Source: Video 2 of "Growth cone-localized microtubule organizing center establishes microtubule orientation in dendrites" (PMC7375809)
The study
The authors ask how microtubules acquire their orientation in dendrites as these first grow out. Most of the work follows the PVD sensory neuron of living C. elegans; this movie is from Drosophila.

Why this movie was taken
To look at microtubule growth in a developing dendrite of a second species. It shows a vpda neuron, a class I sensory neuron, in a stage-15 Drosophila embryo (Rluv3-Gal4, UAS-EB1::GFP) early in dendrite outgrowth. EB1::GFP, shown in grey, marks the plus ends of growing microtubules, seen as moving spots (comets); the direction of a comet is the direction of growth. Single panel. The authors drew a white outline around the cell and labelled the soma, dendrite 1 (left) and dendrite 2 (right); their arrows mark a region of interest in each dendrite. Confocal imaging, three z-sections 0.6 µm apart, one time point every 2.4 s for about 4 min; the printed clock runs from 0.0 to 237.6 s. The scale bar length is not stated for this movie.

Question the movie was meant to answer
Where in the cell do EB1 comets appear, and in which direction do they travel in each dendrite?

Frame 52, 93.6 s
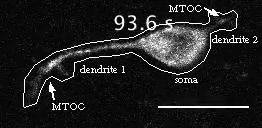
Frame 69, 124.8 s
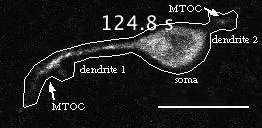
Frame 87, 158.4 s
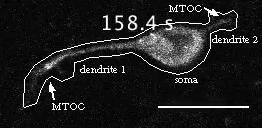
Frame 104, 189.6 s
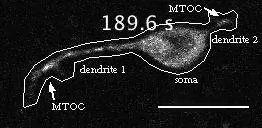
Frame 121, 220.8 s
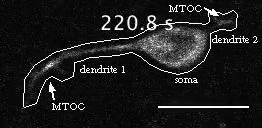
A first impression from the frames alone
The marked site sends microtubule ends almost only toward the soma. Seen: every long comet track from the site runs somaward (clear departures near 75, 110 and 182 s). Tipward of the site there is only faint, irregular EB1, with one possible tipward drift at about 197-211 s. Inference: a simple radial organiser should also send plus ends tipward. The bias could come from oriented nucleation, from regrowth along an existing minus-end-out array, or from tipward ends that undergo catastrophe within a few seconds. The distal segment contains diffuse EB1, so lack of EB1 protein alone does not explain the missing comets.

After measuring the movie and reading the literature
Fly dendrite site is not shown one-way
In one growing fly dendrite, nearly all detected long-running microtubule ends on the soma side of the marked site move toward the cell body, but the only two detectable movements on its tip side go toward the tip, so the site is not shown to work in one direction only.

Growing dendrites contain microtubules whose plus ends point at the cell body. The source paper proposes that a site near the tip makes them. The first reader noted that in this fly neuron the site seems to send plus ends almost only toward the soma. What would prove that, many cells imaged faster and deeper with markers for nucleation and minus ends, cannot be done here; everything below concerns one cell.

On the soma side the statement holds. With repeated frames removed, 12-point paths give 9 somaward hits and 1 tipward, the latter at the movie start; some hits share a track. The direction index is +0.63 and +0.68 in the two windows nearest the site, with a shuffle spread near 0.1. It is weak in the last window late on and off axis. Drift is below a pixel.

On the tip side the statement is too strong. Two of two above-threshold paths are tipward, at 58 and 197 s, and none is somaward. A direction-symmetric null corrected for path length gives p of 0.007 or less in four overlapping windows. Only the second falls in the reader's interval. Against a clear tipward bias, the overall index there is zero, the late half leans somaward, relaxed counts are 2 somaward and 3 tipward, and very short paths miss threshold. Synthetic comets show that long, bright tipward growth would have been found, while three-point comets at 35 grey levels were found a quarter of the time. So long tipward runs are excluded in the imaged slab, brief ones are not.

In the one wild-type worm movie, comets run tipward distally and somaward proximally, as the authors count and draw. Sampled at 2.4 s, the worm tip-side signal disappears, along with nearly all shaft signal. Fly shaft comets survive that sampling, so it is a caution, not a full explanation.

I therefore favour a two-directional site with unequal arms (about 0.6). This is inference. Tracks first appear at 52-65 px, beside a side-branch base, so branch-base nucleation or regrowth of older microtubules remains open.

The somaward tracks are already plotted in Figure 1-figure supplement 1D. Early fly dendrites were earlier reported as mixed on average but sometimes one-way. What is left as new is small: two brief tipward candidates on the tip side of one fly cell, which weaken the one-way reading.

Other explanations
1) One-way output by oriented nucleation, about 0.12. For: no long bright tipward comet, which would have been found. Against: 2 of 2 tip-side paths are tipward. Brief or dim comets are not excluded, so not refuted.
2) Regrowth of minus-end-out microtubules, or nucleation at the branch base beside the site, about 0.18. For: tracks first appear at 52-65 px; fly nucleation machinery sits at branch points (PMC7067398 abstract). Against: repeated emergence from one small zone. No minus-end marker, so untested.
3) Many tip-side comets exist but lie outside the three sections or are too dim, about 0.1; can add to the best reading. For: tip-side signal is about a quarter to four fifths of the shaft's (18-47 against 57-77); short dim comets are mostly missed. Against: shaft-like comets in the slab would be seen.
4) Drift, repeated frames or encoding, near 0 for the long shaft tracks: motion below 1 px, repeats removed, same tracks in the authors' kymograph. For the two faint tip-side paths an imaging artefact is less firmly excluded.

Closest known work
Nearest: PMC7375809 (source, opened). Same cell and tracks plotted; its worm site is two-directional with unequal arms. Left as new: only a count-limited look at the fly tip side (2 brief tipward candidates, 0 somaward).
PMC3570434 (opened): early fly da dendrites, 40-50% minus-end-out on average, many mixed, some mostly one-way in either direction. This mostly somaward shaft fits within that variation.
PMC13739272 (opened): fly c4da, first instar, comets from Rab11 puncta retrograde 10 of 10; tips not visible there. Differs in cell, stage and site.
PMC11128279 (opened): larval class IV, 98.6% retrograde in primary dendrites, more anterograde in short distal branches. Differs in cell and stage.
PMC7067398 (opened): branch-point nucleation machinery in ddaE; supports the branch-base rival, does not test this site.
Yalgin et al. 2015 on Centrosomin and oriented nucleation: title only, from a reference list; not opened.

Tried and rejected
Wide and maximum-projection distal kymographs hit the drawn outline. Worm subsampling in a check used an unscaled speed limit; replaced by a check. Frame-shuffle null removes persistence of stationary patches, so a direction-symmetric null was added. Single-window effects (22-44 px early half -0.40, p 0.005; offset line -0.24, p 0.025) come from many windows and are not relied on. Dendrite 2 shows a somaward track at about 145-160 s but its tip is too short for the comparison. Parts of the two mutant kymographs are degraded by compression and were ignored.

